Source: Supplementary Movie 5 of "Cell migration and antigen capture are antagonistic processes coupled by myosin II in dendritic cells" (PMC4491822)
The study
The authors film immature mouse bone-marrow-derived dendritic cells in narrow fibronectin-coated microchannels that mimic confined tissue space, and examine how myosin IIA and the MHC class II-associated invariant chain (Ii) relate to cell migration and antigen uptake.

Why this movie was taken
It follows an antigen, ovalbumin (OVA), added to the channels just before imaging. OVA carries two dyes: AF488 (green, pH-insensitive, so it also shows OVA in the fluid filling the channel) and CypHer5E (red, fluorescent only at acidic pH, used to mark endolysosomal compartments). Four panels, left to right: WT, MyoII−/− (no myosin IIA), Ii−/− (no invariant chain) and CatS−/− (no cathepsin S, a protease that degrades Ii). Each panel has three stacked rows: OVA, CypHer5E, merge. Widefield epifluorescence, 20X objective, one image per minute; printed clock 00 to 59 min. Scale bar 10 µm.

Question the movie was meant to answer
Does OVA build up in CypHer5E-positive compartments over time, where in the cell, and does this differ between the four genotypes?

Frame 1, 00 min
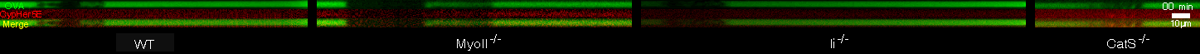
Each immature dendritic cell nearly plugs its fibronectin-coated channel and appears as a dark gap in the OVA-filled fluid, since the antigen has reached the fluid around it but little of its interior. The Ii−/− cell seals well enough to leave OVA several-fold dimmer on one side than the other. In tissue, such cells crawl while sampling their surroundings. From other work, they engulf fluid by macropinocytosis, largely at the front, and pass it to acidifying endolysosomes, where proteases cut antigen for loading onto MHC class II. Myosin IIA supplies the contractility that moves the cell body and may also help form or transport macropinosomes. Ii chaperones MHC II and has been linked to myosin II, while cathepsin S degrades Ii. Removing each protein asks whether motor and chaperone act together in antigen capture. Because AF488 reports OVA at any pH and CypHer5E mainly acidic compartments, internalised antigen should first appear as OVA alone, then overlap with CypHer5E once delivered.

At 00 min, uptake has barely begun in the WT, MyoII−/− and Ii−/− cells, which exclude OVA and hold no discrete endolysosomal cluster; their grainy CypHer5E is probably mostly camera noise. The CatS−/− cell may have started: faint OVA patches inside its body coincide with CypHer5E only just above the fluid level. Front and rear cannot yet be assigned.

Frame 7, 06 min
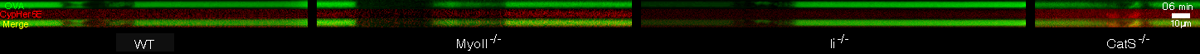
The cells now show which way they crawl. The Ii−/− cell advances fastest, its leading edge displacing OVA-filled fluid steadily at about 6 µm/min. The WT cell follows at roughly half that speed, its rear keeping pace, while the MyoII−/− cell creeps and the CatS−/− cell stays nearly in place. In other work, Ii slows dendritic cells by drawing myosin IIA away from the rear toward the front, so contractility left at the rear could explain the Ii−/− cell's speed, though this is one cell per genotype.

OVA patches now lie behind the front of the Ii−/− cell, one elongated patch travelling forward with it. They lack matching CypHer5E, so they are probably young macropinosomes, or fluid trapped against the wall. The WT cell also has faint OVA near its front. Only the CatS−/− cell gains discrete CypHer5E spots, overlapping OVA and brightening over minutes, which suggests antigen has already reached acidic compartments there.

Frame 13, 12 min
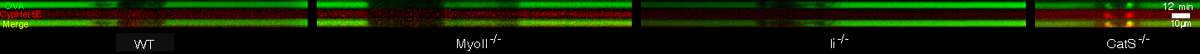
The CatS−/− cell is concentrating antigen in acidic compartments. Its CypHer5E spots brighten into two clusters, about 12 µm apart, that coincide with OVA and flank an OVA-poor gap, probably the nucleus. They are not still: both swing back about 8 µm by 10 min, then return 4–5 µm toward the side other cells crawl to. The OVA-poor outline shifts with them, so the cell body is rocking without net travel. Fresh delivery and further acidification could both contribute to the brightening, and one cell cannot show that losing cathepsin S is the cause.

The Ii−/− cell no longer advances steadily: its leading edge stalls for about three minutes, then surges at 7–9 µm/min. As it surges, streaky OVA appears behind the front and moves forward with it. Still without CypHer5E, this is probably fluid caught by folding membrane or along the walls, perhaps inside young macropinosomes. An earlier patch fades, so not all of this OVA is retained.

The WT front moves about 15 µm, then stops while the rear creeps up, as if protrusion and rear contraction alternate; CypHer5E rises faintly in its OVA-poor body but is not yet compact. The MyoII−/− cell creeps at about 1 µm/min, carrying a broad, intermediate-OVA zone behind its front, perhaps a thin protrusion with fluid around it, without an acidic cluster.

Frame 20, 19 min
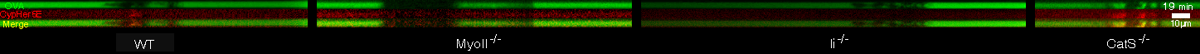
Acidic compartments are now gathering in the WT cell: from about 13–14 min a CypHer5E focus emerges in its middle-to-rear part and persists, with only weak OVA overlap. The front pauses until about 16 min, then extends roughly 7 µm while OVA patches appear just behind it. This arrangement fits capture at the front and acidification farther back, but no patch is seen travelling between them.

The Ii−/− cell has resumed persistent crawling: front and rear both advance about 50 µm, at roughly 7 µm/min. OVA streaks behind its front rearrange from minute to minute without a CypHer5E focus, favouring transient fluid pockets over stable endosomes.

The CatS−/− cell swings forward again: both clusters and the OVA-poor outline shift about 7–8 µm between 16 and 18–19 min, and the clusters spread and dim slightly. At 18 min an OVA patch appears just inside the forward end of the cell, with almost no CypHer5E above the fluid level. By 19 min it outshines the fluid and begins to gain CypHer5E. This is probably a young macropinosome caught at the cell's edge, still close to neutral when first seen.

The MyoII−/− cell still creeps at about 1 µm/min without a clear acidic cluster, so any antigen it holds has not visibly concentrated there.

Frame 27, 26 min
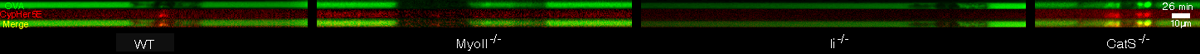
The WT cell now carries its acidic compartments along as it crawls. Its CypHer5E focus brightens and advances about 16 µm, keeping pace with the cell and staying near its middle. This suggests a stable endolysosomal cluster held within the cell body, probably near the nucleus. OVA overlap is modest but slowly rising, so antigen is probably still being delivered.

The OVA patch at the forward end of the CatS−/− cell acidifies in place. Its OVA exceeds the fluid level while CypHer5E catches up over several minutes, and by 25–26 min it joins the front cluster. This fits a captured compartment maturing into an endolysosome. Both clusters brighten, about 15 µm apart, with strong OVA overlap, while swinging back about 8 µm and then partly forward.

The Ii−/− front surges at 7–11 µm/min until 21 min, then slows and nearly stops by 25–26 min. Behind it, a broad OVA-rich zone forms ahead of the OVA-poor cell body. It still lacks CypHer5E, and probably represents fluid around a ruffling front or young macropinosomes.

The MyoII−/− cell keeps creeping at about 1 µm/min. Toward 25–26 min a faint CypHer5E focus, barely above noise, begins to show in the middle of its OVA-poor body.

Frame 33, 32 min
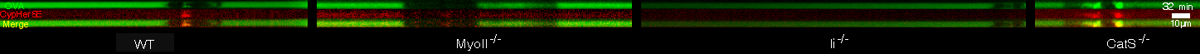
The WT cell is in a contraction-dominated phase. Its rear moves up about 20 µm while its front gains only about 12 µm, so the cell shortens, and both slow after 30 min. The CypHer5E cluster travels about 13 µm, keeping its distance from the front while the rear closes in behind it, so the acidic compartments now sit nearer the rear. OVA within the cluster roughly doubles above the cell-body level, forming clear spots, so antigen is accumulating there.

The CatS−/− endolysosomes swing backward together: both clusters move about 11–14 µm, opposite to the crawling direction of the other cells, and their spacing narrows to about 13 µm. The OVA-poor outline shifts the same way, so the cell body probably moves with them. Strong OVA overlap persists.

The Ii−/− cell resumes crawling at roughly 7–8 µm/min, and its front leaves view around 29 min. OVA behind it forms streaks and curved outlines, suggesting membrane folds or macropinosomes. From about 28 min a very faint CypHer5E spot travels forward with its cell body, the first hint of an acidic compartment there.

The MyoII−/− cell still creeps at about 1 µm/min, and its faint mid-body CypHer5E focus now persists and moves with it, with little OVA.

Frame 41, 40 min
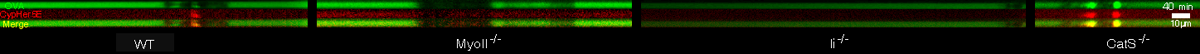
The CatS−/− endolysosomes keep shuttling rather than migrating. Both clusters shift forward about 5–7 µm until 36–37 min, then reverse by 6–8 µm, ending near or slightly behind their starting points. They stay bright and OVA-rich, so antigen remains in acidic compartments while the cell body, or organelle transport within it, probably rocks back and forth.

The WT rear almost stops while its front gains about 4–5 µm, mostly after 35 min. The CypHer5E cluster moves forward about 5 µm with the front, opening distance from the rear, and keeps its OVA spots. This fits a switch back to protrusion, with the endolysosomes probably carried along with the nucleus or by microtubule transport.

The MyoII−/− front and rear both creep at about 1 µm/min, so some slow locomotion persists without myosin IIA. Its weak CypHer5E focus holds its place near the middle of the body, so acidic compartments can gather without this motor, though OVA there is barely above the surrounding cell. The Ii−/− rear stalls until about 39 min, and a faint CypHer5E focus with a weak OVA spot stays in the visible part of the cell before moving out of view. Acidification is therefore not absent in that cell, only weak in this view.

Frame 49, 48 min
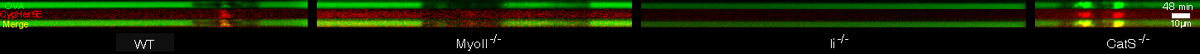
The WT cell is back in coordinated locomotion: rear, front and CypHer5E cluster all advance about 16–18 µm. The cluster speeds up from roughly 1 to 3–4 µm/min, so protrusion and rear retraction are now coupled. The endolysosomes stay in the middle of the cell, probably held near the nucleus, and the OVA within them continues to brighten.

The CatS−/− cell repeats its shuttling. Both clusters run forward about 11 µm between 41 and 44–45 min, then reverse, the trailing one farther, leaving them about 18 µm apart. The trailing cluster briefly separates into a bright part and a fainter, OVA-rich part with weaker CypHer5E, perhaps compartments that differ in acidity or load, although the brightest signal is saturated. OVA-rich acidic compartments persist throughout.

The MyoII−/− cell lengthens: its front gains about 9 µm and its rear only about 3 µm, consistent with weak rear retraction without myosin IIA. Its weak mid-body CypHer5E focus is carried along with only faint OVA. The Ii−/− rear leaves view, so that panel no longer reports on antigen handling.

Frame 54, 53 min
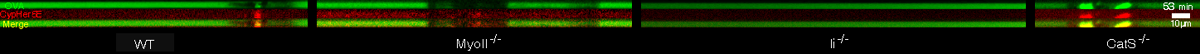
The WT cell crawls as a coupled unit. Its rear, front and CypHer5E cluster each advance about 18–20 µm, with the cluster slowing from roughly 5 to 2–3 µm/min after 51 min. The cluster becomes more compact but keeps its place in the cell, so the endolysosomes are probably still carried with the nuclear region. OVA within it is now several times brighter than the surrounding cell and in spots approaches the fluid level, so antigen is visibly retained.

The CatS−/− clusters now move independently. The leading one backs up about 5 µm by 50–51 min, then advances 9–10 µm and stretches lengthwise. The trailing one splits at 51 min and regroups with little net travel, so their spacing falls to about 12 µm, then reaches 20 µm. Whole-cell rocking alone therefore cannot explain the shuttling; microtubule motors or local cytoplasmic deformation probably contribute. Both stay rich in OVA and acidic.

The MyoII−/− cell creeps at about 1 µm/min or less. Its mid-body CypHer5E focus strengthens, standing out even though the whole panel, fluid included, brightens for these minutes. OVA there is still faint. The Ii−/− channel remains empty.

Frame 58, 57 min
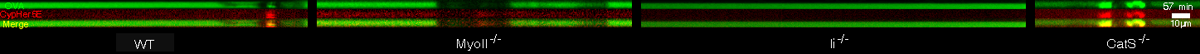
The CatS−/− endolysosomes enter another shared forward phase. After little movement to 54 min, both clusters shift together, fastest between 54 and 55 min. The trailing one gains about 10 µm and the leading one about 7 µm, so their spacing narrows. This restores a role for whole-cell movement, with local transport probably explaining the difference. By 56–57 min the leading cluster opens into two lobes joined by an OVA-rich arch with weaker CypHer5E, probably compartments spreading around an obstacle such as the nucleus or a vacuole. Both clusters remain OVA-rich and acidic.

The WT endolysosomes advance about 7 µm while the rear stalls, so coupling has loosened: the cell interior moves ahead of a lagging tail. The cluster keeps its bright OVA spots.

The MyoII−/− rear now gains about 5 µm, similar to its outer front, showing that slow retraction can occur without myosin IIA. Its mid-body CypHer5E focus is brighter than before, with a small, weak OVA spot, so some antigen may be reaching an acidic compartment. The Ii−/− channel stays empty.

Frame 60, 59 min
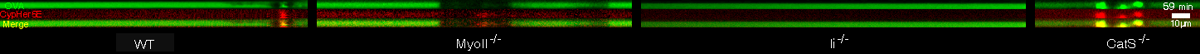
The CatS−/− endolysosomes reverse again, ending the shared forward phase. The trailing cluster retreats about 3 µm, mostly in the last minute. The arch joining the two leading lobes is lost by 58 min: the rear lobe moves back about 4 µm and flattens against one wall, while the front lobe shifts back only 1–2 µm and then holds. Separate compartments probably slid apart, though fission or a bridge leaving focus is possible. Both lobes stay OVA-rich and acidic.

The WT CypHer5E cluster advances about 7 µm at roughly 3–4 µm/min, while the tail still lags, so the cell interior is probably pulling ahead of incomplete rear retraction. Its OVA spots are at their brightest. The MyoII−/− cell barely moves, but its mid-body CypHer5E focus is now distinct, with a weak OVA spot; the Ii−/− channel stays empty.

Over the hour, OVA in acidic compartments was earliest and strongest in CatS−/−, rose steadily in WT, was late and weak in MyoII−/−, and only faint in Ii−/− before that cell left. One cell per genotype cannot establish genotype effects, and panels may be displayed at different gains.

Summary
Immature dendritic cells crawl through confined spaces while engulfing fluid, which they acidify so that proteases can process antigen for MHC class II. At 00 min the cells displace OVA-filled fluid and contain no clear acidic cluster, apart from a faint start in CatS−/−. The CatS−/− cell has clear OVA-rich CypHer5E spots by about 6 min. They grow into two clusters that persist to 59 min while swinging back and forth. The WT cell forms a CypHer5E focus at 13–14 min and carries it forward, alternating front extension, rear retraction and coordinated crawling, while the OVA in it keeps rising. The Ii−/− cell moves fastest, often 7–8 µm/min despite stalls. OVA streaks change behind its front without acidifying visibly; a faint focus travels with its body from about 28 min until it passes out of view near 40 min, and the cell has left by 48 min. The MyoII−/− cell creeps at about 1 µm/min; a weak mid-body CypHer5E focus appears around 25 min and slowly strengthens. One OVA patch at the forward end of the CatS−/− cell appears at 18 min nearly without CypHer5E and gains it over about 8 min before joining a cluster, so capture followed by acidification is visible at least once.

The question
The movie answers this partly. OVA builds up in CypHer5E-positive compartments earliest and most strongly in the CatS−/− cell, clearly by 12 min, in two clusters flanking an OVA-poor zone, probably the nucleus. The WT cell builds up OVA more slowly in one cluster, in the middle-to-rear part at 19 min and nearer the middle later; its OVA is weak at 19 min, clear by 32 min and brightest at 59 min. The MyoII−/− cell forms only a weak mid-body acidic focus with little OVA, and the Ii−/− cell shows a faint one before leaving. The difference is visible, but with one cell per genotype and possibly different display gains it cannot be assigned to the genes. Bright OVA in the fluid also masks weak internal signal, the CatS−/− clusters saturate, and retention combines uptake, acidification and degradation.

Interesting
1. The CatS−/− acidic clusters reverse repeatedly from 10 min on (for example 36–37, 44–45 and 57–59 min), mostly together but sometimes independently. The cell body probably rocks while microtubule motors compete. The movement is clear; the mechanism is uncertain. Tracking nucleus, membrane and microtubules, with dynein or kinesin inhibition, would separate these causes.

2. In the WT focus CypHer5E appears before much AF488 is visible, and OVA then catches up, although OVA carries both dyes. Early on, little antigen may have been delivered, AF488 may be lost to proteolysis or quenching, or fluid fluorescence may hide it. I am fairly sure of the sequence, less of its cause. Washing out OVA after a pulse, inhibiting proteases and confocal imaging would test this.

3. OVA streaks in the fast Ii−/− cell rearrange within minutes without acidifying visibly, while a faint acidic focus appears later in its body. The streaks could be membrane folds, fluid leaking along the walls, or macropinosomes that recycle before acidifying. Confidence is low. A membrane dye, Rab5 and Rab7 reporters and faster confocal imaging would show whether they seal and mature.

